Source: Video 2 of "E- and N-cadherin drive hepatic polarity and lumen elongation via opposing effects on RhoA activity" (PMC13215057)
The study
The authors use Can 10 cells, a rat hepatocyte line that forms bile canaliculi (narrow apical lumens between neighbouring cells), to ask how two cadherins and regulators of the small GTPase RhoA contribute to cell polarity and lumen formation. ARHGEF17 is a guanine nucleotide exchange factor for RhoA.

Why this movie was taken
To test how ARHGEF17 distribution relates to F-actin. Live Can 10 cells expressing ARHGEF17-GFP (green) and mScarlet–β-actin (red) are given 10 µM latrunculin A (LatA), a drug that depolymerises F-actin, at time 00:00. Three panels show the same field: merge (left), ARHGEF17-GFP (middle), mScarlet–β-actin (right). Spinning disk confocal, one image every 2 min; printed clock is hh:mm, 00:00 to 00:28. Scale bar 10 µm. No untreated control is shown alongside.

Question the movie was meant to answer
Does the distribution of ARHGEF17-GFP, at cell–cell contacts, the cell cortex or elsewhere, change or stay the same over time in LatA, and how does it compare with the actin signal?

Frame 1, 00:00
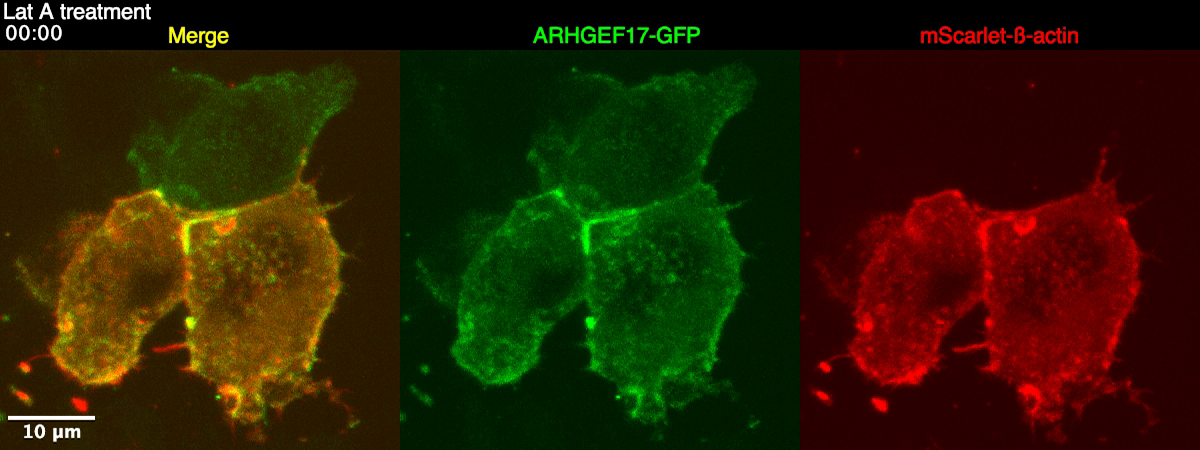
These hepatocyte-line cells hold each other through cadherin junctions backed by cortical F-actin. In hepatocytes generally, RhoA drives actin assembly through formins and myosin II contraction through ROCK, tensioning the junctions and the canalicular cortex. ARHGEF17 loads RhoA with GTP, so its location suggests where RhoA could be activated, though the GFP reports the protein's position, not its activity. Latrunculin A sequesters actin monomers, so filaments that turn over are lost; the test is whether ARHGEF17 needs those filaments to stay in place.

At time zero the actin network still looks intact. Two lower cells carry both markers, while the upper neighbour shows ARHGEF17-GFP with almost no mScarlet–actin, so the actin along its border comes mainly from the lower cells. ARHGEF17 is most concentrated where the three cells meet and along the adjoining contacts, with weaker signal along free cortex and in cytoplasmic puncta, some ring-like. Actin largely overlaps it at contacts and cortex, but also fills thin protrusions and curved patches, probably ruffles, where ARHGEF17 is less prominent. The contact between the lower cells is closed at its upper part and gapes below; no clear canaliculus is visible. Overlap alone cannot show that actin recruits ARHGEF17.

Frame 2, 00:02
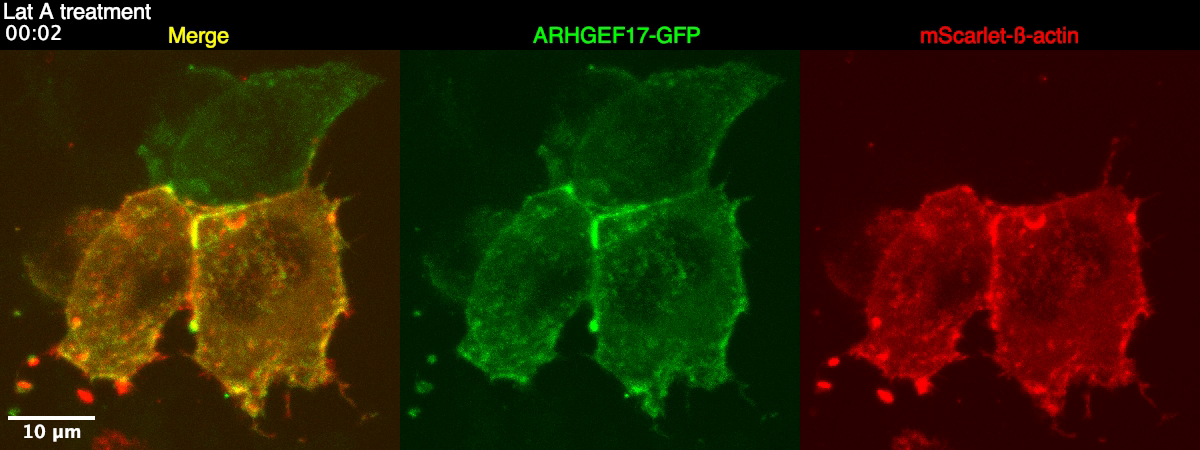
The lower cells are starting to lose their most dynamic actin, and their edges move in two directions: outer free margins pull in, while the edges facing each other close on the gap between them. The rod-like protrusion that reached into that gap has gone, and the contact above it lengthens from about 10 to 11 µm, so adhesion holds or even extends as the drug arrives. The curved ruffle at the base of the right-hand cell has collapsed into a patch, and actin along its outer edge is patchier. That margin now bows inward between pointed corners, as expected if remaining myosin tension pulls a weakening cortex between points still held by adhesions. Fast-turnover filaments should go first once latrunculin traps monomers, although protrusions also come and go unaided, and there is no untreated control.

The contact between the lower cells keeps its actin, as does the curved patch beside it, so these filaments probably turn over more slowly. ARHGEF17 remains strongest at the three-cell meeting point and adjoining contacts, and still marks the free cortex. Because actin persists there too, this does not yet test whether ARHGEF17 depends on it.

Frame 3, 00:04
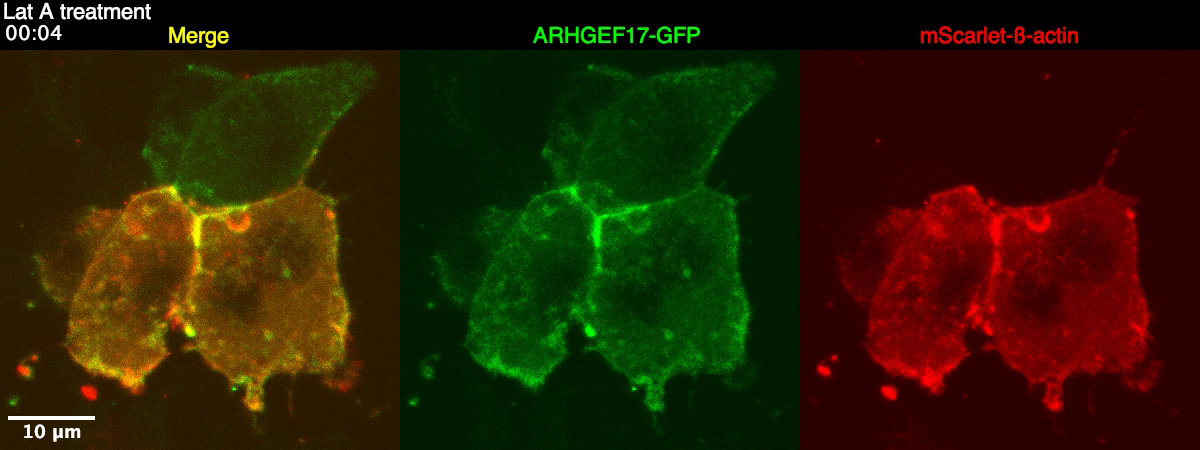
The lower cells are losing the actin that shaped their free edges while their shared contact keeps zipping downward. The contact is now about 13.6 µm long, a third longer than at 00:00, with actin clumps gathered at its lower end where the two edges have met. A cortex that pulls less would let the facing edges relax together, although overlapping edges in this plane could look the same. In the right-hand cell, most fine spikes have gone, the outer margin is smoother and its inward notch has filled out, while a blunt stalk remains at the base; a thin protrusion along the upper cell's flank also survives. Its footprint shrinks slightly. Diffuse actin in its cytoplasm has not yet risen, so bulk filament loss has barely begun.

The upper contact and the curved patch stay bright. Beside the junction ARHGEF17 now outlines rounded lobes, one of them framed by the curved actin patch.

ARHGEF17 still lines the contacts, the three-cell junction and the smoothed free cortex. Actin is still enriched along that same cortex, about 1.4 times the cytoplasm, so persistence there does not yet show anchoring without filaments.

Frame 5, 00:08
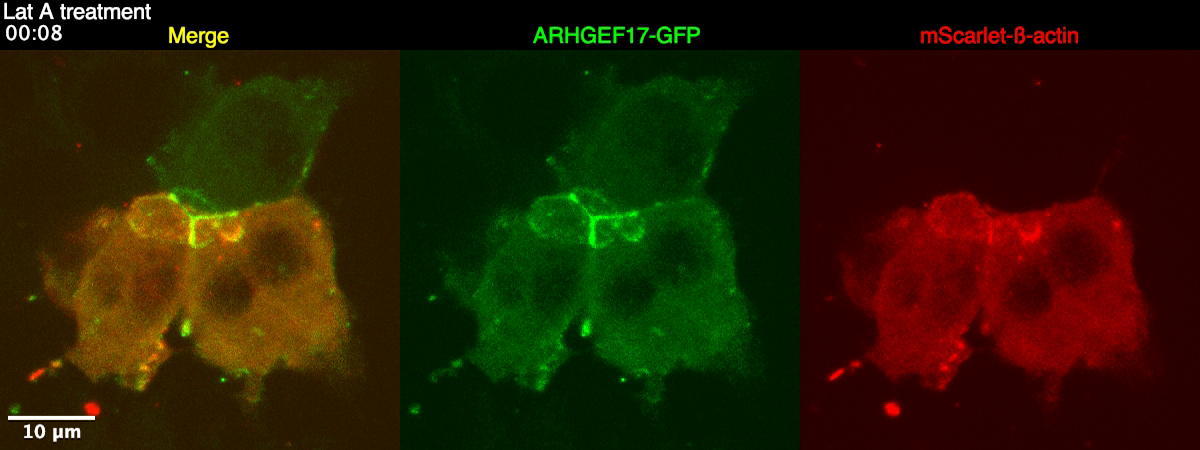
The lower cells have now lost most of their organised actin, and mScarlet–actin has risen by about 30% in the right-hand cell's cytoplasm since 00:04, as expected when filaments become monomer. The actin line on the contact between the lower cells fades along its whole length, leaving a thin stub near the three-cell junction, alongside the dimmer curved patch and clumps at the left-hand cell's retracting lower edge. The contact itself stays closed, so the cells still adhere. The right-hand and upper cells are drawing in, the upper one losing about a tenth of its footprint.

ARHGEF17 now separates into two populations. Around the lower cells it leaves the free cortex and lower contact in step with actin and rises by about 30% in the cytoplasm. That fits its direct F-actin-binding domain; in endothelial cells latrunculin A abolishes its association with actin (PMC3404065). Defocus may add to the loss, since margins blur. ARHGEF17 stays sharp at the three-cell junction and upper contact, in a spot at the contact's lower end, around rounded lobes beside the junction, possibly bleb-like, and along part of the upper cell's outer flank. At the junction it outlasts most of the actin, so junctional or membrane partners probably help hold it, though residual stable filaments could too.

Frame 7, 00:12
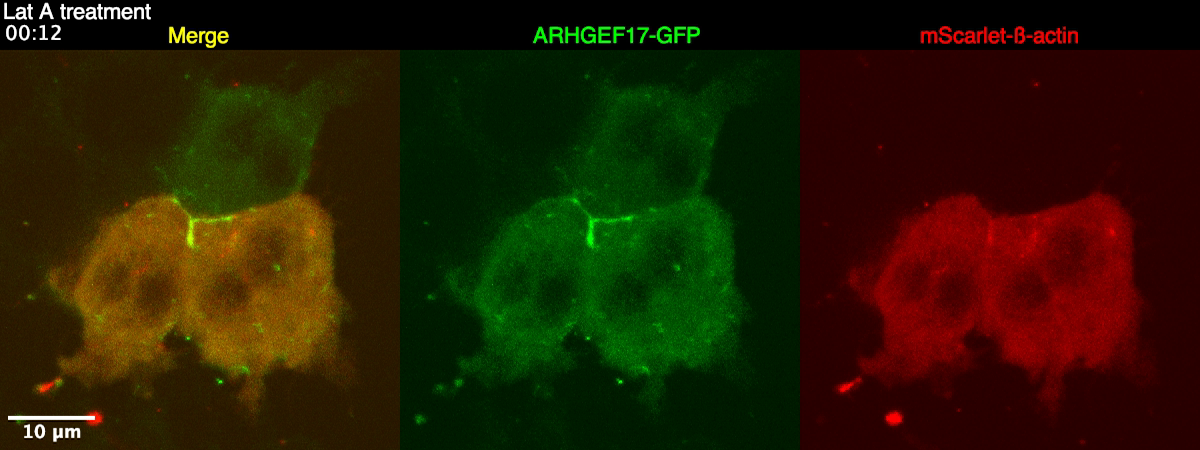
The lower cells have almost no organised actin left, and the upper cell is rounding too. Its spread margins have withdrawn, its footprint is about 20% smaller than at 00:04, and two nuclei now show in it, as they do in each lower cell. It carries almost no actin reporter, so its shape is the only sign here that the drug is weakening its cortex. In the lower cells the clumps and the curved patch have dispersed into nearly uniform cytoplasmic mScarlet–actin, leaving a weak junctional stub and a few specks.

ARHGEF17 is now held in fewer places: the spot at the contact's lower end had shrunk to a dot by 00:10, and the lobe outlines had gone by 00:12. Around the left-hand cell's lobe, actin faded first and ARHGEF17 lingered about two minutes; around the curved patch the two dimmed together. ARHGEF17 may therefore depend on actin there, though lobe collapse or focus drift could also explain the loss.

At the three-cell junction, ARHGEF17 stays strong on the upper contact between the lower cells and on the arm beneath the upper cell, while the third arm, toward the left-hand cell's free edge, is dimming. No actin line remains under the upper cell's arm, although the right-hand cell there expresses the reporter. This strengthens the case for junctional partners, possibly cadherin-associated, although a small filament pool could contribute.

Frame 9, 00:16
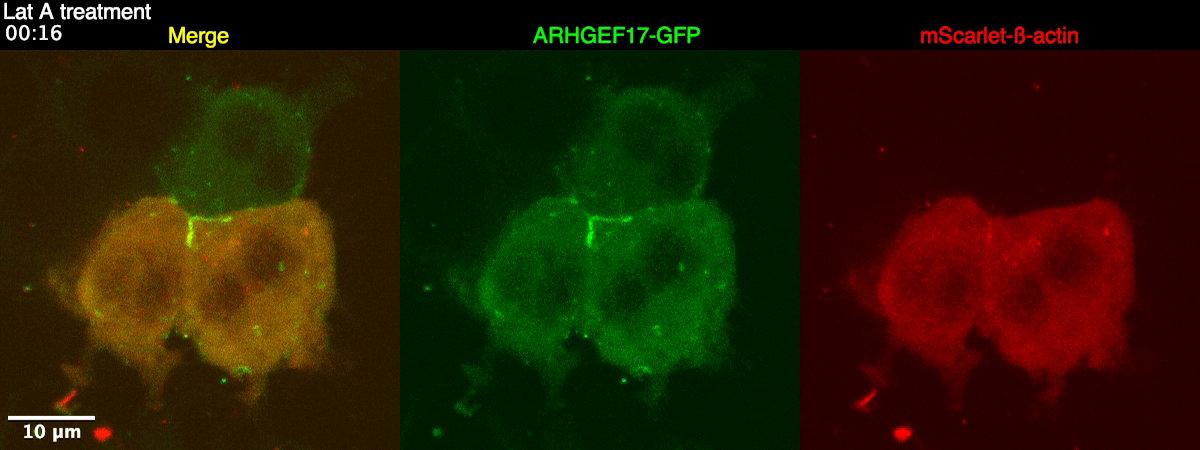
The left-hand cell now rounds up in its turn, after its two neighbours had begun. Its footprint falls by about a tenth in four minutes as it draws its lower margin up, leaving narrow tails separated by deepening bays. Without a cortex to support a spread edge, the margin probably withdraws between remaining adhesions, through membrane tension or residual contractility. Its nuclei also blur, so a focus change may contribute to the new outline.

ARHGEF17 stays concentrated along the upper contact between the lower cells and the short arm beneath the upper cell, both only about a tenth dimmer than at 00:12. mScarlet–actin on the contact is a faint, broken line, and a brighter actin speck on it coincides with a brighter stretch of ARHGEF17. The other arm, between the upper and left-hand cells, has dropped to about half its 00:12 strength, leaving little more than a spot at its far end, so retention differs between the arms. The steady signal on the two surviving arms shows the pool is maintained, not how fast it exchanges, and the faint actin leaves room for resistant filaments.

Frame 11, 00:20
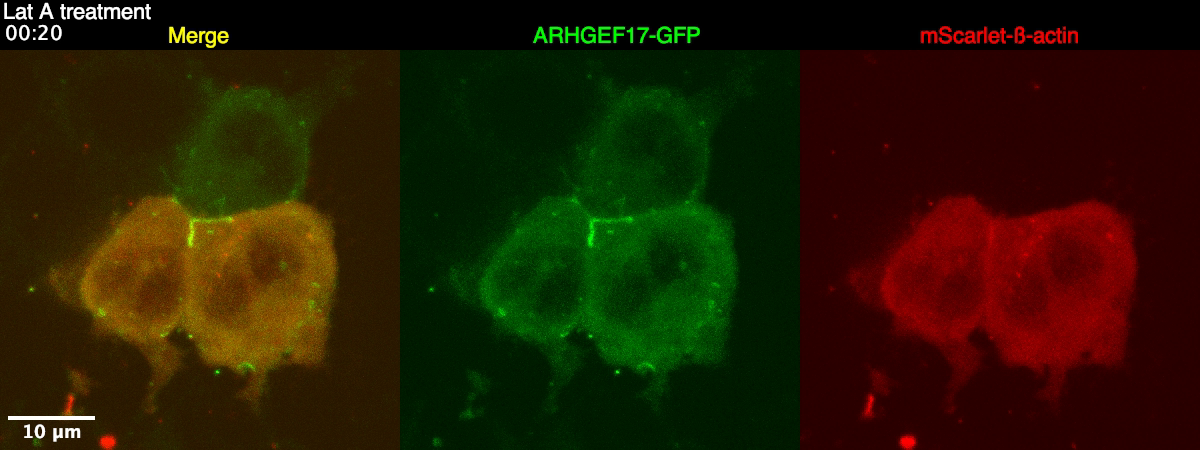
ARHGEF17 is still held at the junction after 20 minutes of latrunculin, while the cytoplasm around it stays filled with diffuse actin. The bright arms, along the upper contact between the lower cells and beneath the upper cell, keep their shape and only dim slightly. The third arm, between the upper and left-hand cells, stays as weak as at 00:16 although the left-hand cell's nuclei come back into view, so its loss is probably real and not just a focus effect. ARHGEF17 is thus kept on some sides of the three-cell junction more than others.

mScarlet–actin on the upper contact is still a faint line, at most a third of its starting strength and steady since 00:10, so a resistant filament pool there cannot be dismissed. A small ARHGEF17 crescent also persists at the right-hand cell's free lower edge without matching actin enrichment, so retention is not purely junctional; a membrane fold or vesicle could explain it.

The left-hand cell continues to round up modestly, leaving its tails behind, yet the cells remain attached, so adhesion survives severe actin loss.

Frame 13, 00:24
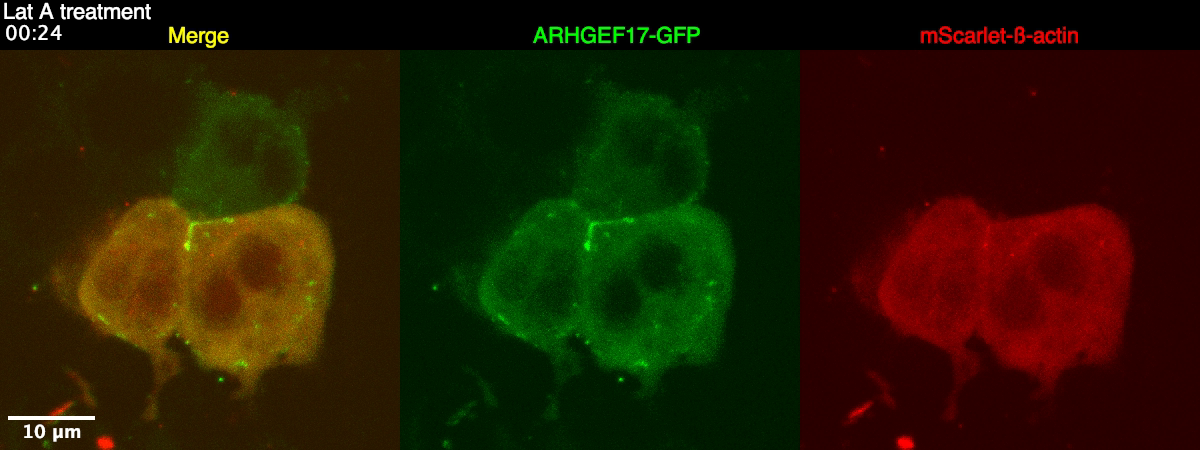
The junctional ARHGEF17 pool is still held, but it is shifting within the contact between the lower cells. It was slightly stronger toward the three-cell junction up to 00:20; its balance tips the other way at 00:22, and by 00:24 its lower end forms a bead about one and a half times as strong as its upper end. A spot of mScarlet–actin sits at the same place in both frames. ARHGEF17 may be clustering with junctional partners, with a small filament remnant, or both; since neighbouring ARHGEF17-rich sites show no actin spot, signal crossing between channels is unlikely. The arm beneath the upper cell keeps the bright far end it has had since about 00:14. The right-hand cell's nuclei are sharper, so some focal shift accompanies this change.

ARHGEF17 also marks short patches along the lower free edges of both lower cells, including the former crescent, without comparable actin spots. Along the left-hand cell these patches have become clearer since 00:20, as its rounded margin sharpens, so they may be newly gathered or simply better seen edge-on. They are probably membrane patches or vesicles. Overall cell shape and attachment barely change.

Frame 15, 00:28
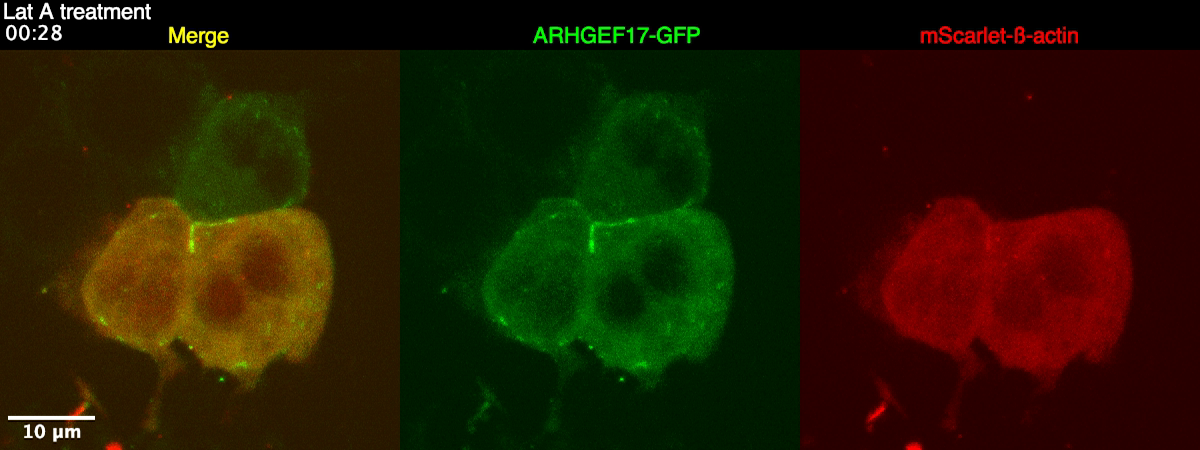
ARHGEF17 ends the 28 minutes still concentrated at the three-cell junction, with a lasting tilt along the contact between the lower cells. The bead of 00:24 spreads back into a line, but the lower end stays about 1.3 times as strong as the upper end, so a modest redistribution within the junction is likely; its cause is unknown. The arm beneath the upper cell is continuous.

mScarlet–actin remains almost uniform, apart from a weak, short line on the upper contact, whose brightest point lay within the ARHGEF17-rich lower end at 00:26. Both retained ARHGEF17 arms have lost only about a quarter of their excess over the cytoplasm since 00:12, far less than actin lost earlier. Junctional ARHGEF17 therefore does not scale with bulk F-actin, and is probably held by membrane or junctional partners, though the filament remnant could contribute. Short ARHGEF17 patches also persist at the lower cells' free edges. The cells stay attached and barely change shape.

Overall, ARHGEF17 behaves as two pools: the free-cortex and lower-contact signal faded in step with actin, while the upper junction kept most of its own. Without an untreated control, the cortical loss cannot be firmly assigned to latrunculin, and neither RhoA activity nor the anchoring partner is shown.

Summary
These hepatocyte-line cells hold each other at junctions backed by cortical actin. ARHGEF17, which activates RhoA, could promote actin assembly and contraction where it sits, but the GFP shows only its position. It binds F-actin directly, and in endothelial cells latrunculin A abolishes that association (PMC3404065). At 00:00 ARHGEF17 and actin overlap along contacts and cortex, with most ARHGEF17 at the three-cell junction. As latrunculin traps monomers, actin goes unevenly: a protrusion by 00:02, most fine spikes by 00:04, and the free cortex and contact lines between 00:04 and 00:08, as diffuse actin rises in the cytoplasm. ARHGEF17 leaves the free cortex and lower contact in the same interval, yet persists at the upper junction through 00:28. The cells round up in turn: the right-hand cell first (mainly by 00:08), the upper cell mainly from 00:04 to 00:12, the left-hand cell mainly from 00:12 to 00:20, probably because the weakened cortex no longer supports spread edges. The contact between the lower cells lengthens from about 10 to 13.6 µm by 00:04 and stays closed, so adhesion outlasts most visible actin.

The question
ARHGEF17 distribution partly changes and partly stays the same. Its free-cortex and lower-contact signal declines with actin, mostly between 00:04 and 00:08, and its cytoplasmic signal rises. The upper contact between the lower cells and the arm beneath the upper cell stay enriched to the end, losing only about a quarter from 00:12 to 00:28, when actin is nearly diffuse; the third arm fades. Junctional ARHGEF17 therefore does not follow bulk F-actin, which the movie shows clearly. Whether it needs no filaments is answered only partly: the upper contact keeps a faint actin line, at most a third of its starting strength, and an actin spot matches the ARHGEF17 bead at 00:24. The arm beneath the upper cell has no visible actin line, but the upper cell has almost no actin reporter. Focus shifts and the missing control leave the cause of cortical loss uncertain.

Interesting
1. Retention is restricted within one contact: ARHGEF17 stays along the upper 3 to 4 µm between the lower cells but not farther down, although the contact is closed there. A distinct junctional domain, perhaps cadherin-rich, could hold it. The pattern is clear, the cause a guess. Imaging ARHGEF17, and a mutant that cannot bind actin, with E- and N-cadherin, before and after depleting each, would test it; FRAP would measure exchange.

2. Short ARHGEF17 patches lie along the lower cells' free edges late on (00:20 to 00:28) without matching actin enrichment, and become clearer along the left-hand cell as it rounds. They could be membrane clusters, adhesion remnants or vesicles; moderately sure they are real, unsure what they are. Membrane, endosome and adhesion markers in z-stacks, with vehicle controls, would separate these.

3. All three cells show two nuclei by 00:12, whereas the non-dividing cells clear enough to judge in the study's other two movies show one. In hepatocytes, binucleation can follow failed cytokinesis with active RhoA lost from the midbody (PMC5125678). The nuclei are clear, but three cells are few and any link to ARHGEF17 expression is speculative, since the authors' Video 3 legend says ARHGEF17 is needed for RhoA activation at the canaliculus but not the midbody. Counting nuclei in untransfected, overexpressing and depleted cells would test it.

